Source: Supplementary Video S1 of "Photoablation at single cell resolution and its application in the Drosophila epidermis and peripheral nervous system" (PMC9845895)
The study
The authors aim a near-infrared femtosecond pulsed laser at chosen cells in the epidermis and touch-sensitive bristles of living Drosophila pupae, then follow the targeted cells and their surroundings by confocal microscopy.

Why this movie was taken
It is a test of the basic method on a single epidermal cell, in a pupa 40 h after puparium formation. Epidermal nuclei are labelled by the Diap1-GFP reporter. The tissue is seen from the side (z-dimension), with three neighbouring nuclei in a row. Left panel: GFP in grey. Right panel: the same view coloured by signal intensity (yellow-orange high, purple-blue low). The laser (780 nm, 70% power, 1.02 µs dwell time, one iteration) was aimed at a circular region about 1.7 µm wide in one nucleus. The exact moment of the pulse is not marked. Frames are 10 s apart, with a printed clock from 0 to 40 s. Scale bar 5 µm.

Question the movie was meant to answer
What happens to the nuclear GFP signal of the targeted cell and of its neighbours around the time of the laser pulse?

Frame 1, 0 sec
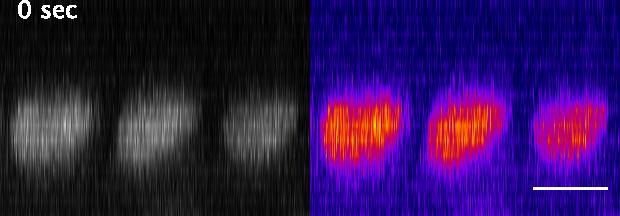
The pupal epidermis is a single sheet of epithelial cells joined by junctions, and here it is cut side-on so that three neighbours each present one nucleus. The Diap1-GFP reporter fills those nuclei. In other work, diap1 is a classic target of the Hippo pathway effector Yorkie (PMC4789802), so cells can differ in brightness. Plain GFP has no nuclear import signal and slips passively through the nuclear envelope (PMC5780497), so a reporter this nuclear is presumably imported actively. It stays concentrated only while import works and the envelope is intact, and it shines only while its chromophore is intact.

The experiment tests that containment and fluorescence. Femtosecond near-infrared pulses are absorbed by several photons at once, essentially only at the focus, so a spot about a third of a nucleus wide should damage one cell and spare those touching it. A loss of signal could mean bleaching, leakage through a torn envelope, or destruction of the nucleus.

At 0 s all three nuclei look intact: each holds GFP throughout its roughly 5 µm width, with dark cytoplasm and cell borders between them and no hole or local flare. One end nucleus is dimmer, at about 70% of the other end nucleus, probably from lower reporter expression or a different depth in the optical section. Their vertical edges are blurred by axial resolution, so true nuclear height is uncertain. This is apparently the pre-pulse baseline.

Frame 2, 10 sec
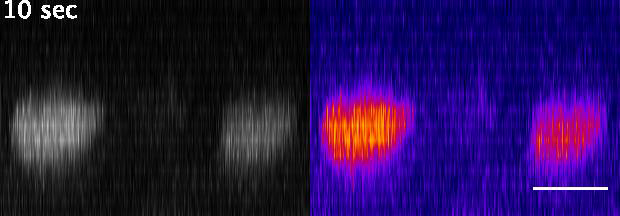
The targeted cell is the middle one, and within one 10 s interval its nucleus has lost more than 90% of its GFP, through its full width and depth. This is far too fast for reporter shutdown, protein turnover or apoptosis, so the pulse almost certainly fell between these frames.

The loss extends well beyond the 1.7 µm target. Free GFP crosses a nucleus in about a second or less, so bleaching a spot can drain the whole pool, but a single brief pass would probably leave a dimmer nucleus. What remains is a very faint haze, about a tenth of the original signal. It has lost the nuclear outline: it lies nearer one face of the sheet and spreads into the formerly dark gap beside the brighter neighbour. This suggests that some GFP escaped through a torn envelope, although most was diluted below detection, lost from the cell or destroyed. Cell death is not yet shown.

Both neighbours keep their GFP, the brighter one slightly brighter than before and the dimmer one slightly fainter, so the loss of signal is confined to one nucleus. Both also shift a little toward the targeted cell, the dimmer one by about 0.4 µm and the brighter one by less than 0.2 µm, near the limit of certainty. The cells around the target may already be settling toward it, or their nuclei may be sectioned slightly differently.

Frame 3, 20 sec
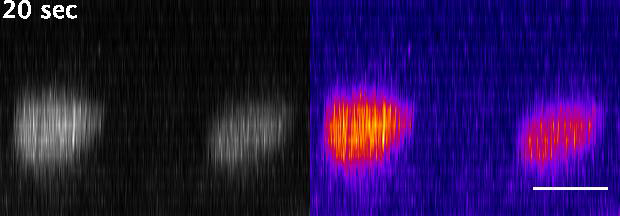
The targeted cell shows no recovery. Its nucleus stays dark, and the faint haze left at 10 s has sunk almost to background, as expected if the last GFP is dispersing or leaking away. In another pupal epidermis, wounded with a different pulsed laser, cells with only a damaged nuclear envelope held a diffuse nuclear reporter for more than a minute, whereas ruptured or lysed cells lost it altogether (PMC8476025). The rapid clearing here fits rupture better, but no membrane marker tests that. Nothing returns within this interval, so there is no sizeable intact pool refilling the nucleus and no photoswitching that reverses in seconds. Permanent bleaching would also stay dark, so cell death remains unproven.

The dimmer neighbour now moves most clearly: its nucleus advances roughly 0.6 µm farther toward the targeted cell and leans that way, while keeping its GFP. The brighter neighbour stays in place to within about 0.1 µm, so whole-tissue drift is unlikely. Probably the damaged cell has lost volume or stiffness, letting its neighbour be drawn or pushed into the space. Ten seconds seems too short for an actomyosin wound ring, which in other epithelia assembles over minutes. A slight change in which part of the nucleus is sectioned could contribute.

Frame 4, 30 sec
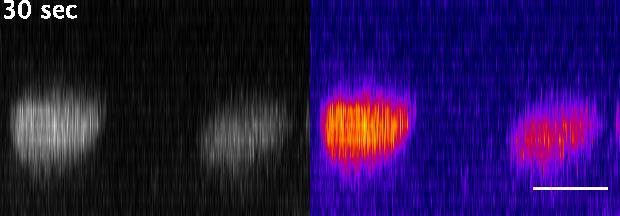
The dimmer neighbour keeps moving toward the targeted cell, more slowly: its nucleus travels about 0.3 µm in this interval, after about 0.6 µm in the last one. It moves largely as a body. Its leading edge gains somewhat more than its trailing edge, and it remains slanted, but any lengthening is within the blur of the edges. Its GFP is about as bright as before and stays contained, so its envelope is probably intact. A further nucleus is just entering the section behind it, suggesting that cells beyond the first neighbour move the same way, as expected in a sheet coupled by junctions.

The brighter neighbour does not close in from the other side. Its nucleus holds its place to within about 0.1 µm, although it looks slightly larger and brighter, probably because a fuller part of it is now in the section. Since one neighbour moves while the other stays put, the gap between them narrows, and drift of the whole tissue cannot explain it. One-sided yielding of the damaged cell, or local flow of the sheet on that side, is plausible, but membranes are unlabelled.

The targeted nucleus remains dark, with no recovery, so bleaching and lethal damage are still not separated.

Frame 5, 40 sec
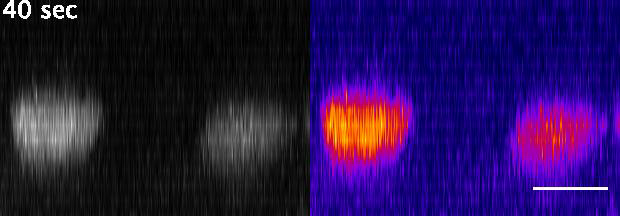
The tissue appears to be settling. The dimmer neighbour has stopped advancing: its nucleus moves less than 0.1 µm in this interval, and the edge facing the targeted cell holds its 30 s position. The nucleus is also less slanted. Part of its earlier lean probably came from motion while its optical slices were collected one after another, so the lean need not mean that the nucleus was deformed. A faint haze now links its trailing side to the further nucleus behind it, perhaps only blur between the two. A shift that slows within tens of seconds fits passive mechanical relaxation after local damage better than a sustained contractile wound response, though no marker here reports tension.

The brighter neighbour is essentially unchanged, and both neighbours still contain their GFP, so their nuclear envelopes are probably intact.

The targeted nucleus remains dark about 30 s after the loss was first seen. The pulse has therefore abolished one cell's nuclear signal without detectable loss next door. Whether that cell is dead or only bleached needs longer follow-up or a membrane or death marker.

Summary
The pupal epidermis is a junction-coupled cell sheet in which each nucleus holds Diap1-GFP as long as its envelope and the fluorophore stay intact. At 0 s, three neighbouring nuclei all contained GFP, the one at one end being dimmer. By 10 s the middle nucleus had lost more than 90% of its signal. The faint haze that remained no longer followed the nuclear outline and was almost gone by 20 s. Nothing returned through 40 s. Loss this fast points to physical damage or bleaching by the pulse, not to reporter shutdown or apoptosis.

Both neighbours kept their GFP. The brighter one's nucleus lay less than 0.2 µm closer to the target by 10 s and then stayed in place. The dimmer one moved about 0.4, 0.6 and 0.3 µm toward the target in the first three intervals, then stopped, its facing edge having advanced about 1.4 µm in total. The space between them therefore narrowed from about 9 to 7.5 µm, almost entirely from one side. Probably the tissue relaxed around a weakened cell, with some change of section contributing.

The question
The targeted nucleus loses its GFP almost completely between 0 and 10 s, across its whole visible extent, and does not recover at 20, 30 or 40 s. Both neighbours retain GFP in every frame: the dimmer one stays within about 5% of its starting brightness, and the brighter one gains about 20% by 40 s, probably because more of it lies in the section. The movie answers the question about signal clearly: the 0 and 10 s frames show selective loss, and the later frames show that it persists for at least 30 s. It only partly supports ablation, because bleaching, envelope rupture and nuclear destruction could all leave a dark nucleus. The pulse cannot be timed within the 10 s interval, and only one cell was tested.

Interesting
First, signal vanished far beyond the 1.7 µm target, leaving for one frame a diffuse haze of about a tenth of the original signal that reached outside the old nucleus. This hints that some GFP escaped through a torn envelope and then left the cell or dispersed. In another pupal epidermis, wounded with a different laser, complete rapid loss of a nuclear reporter marked ruptured or lysed cells, while envelope damage alone left it diffuse in the cell (PMC8476025). Bleaching of a mobile pool could still account for most of the loss. The loss is certain, its mechanism is not. A second nuclear marker such as histone-RFP, a membrane marker, a dye-entry assay and a lower-power bleaching control would separate these.

Second, the dimmer neighbour's nucleus approached the target while the brighter one stayed almost still. Whole-tissue drift would not narrow the space, so the damaged cell may have lost volume or tension, or the sheet may have flowed locally on one side. I am fairly sure of the approach and unsure of its cause. Labelled junctions and myosin, faster volumes and mock-irradiated controls would test it.

Third, the end nucleus was dimmer from the start. This may reflect different Yorkie activity, or merely depth or sectioning. Confidence is low. Full volumes normalised to a constitutive nuclear marker would tell.

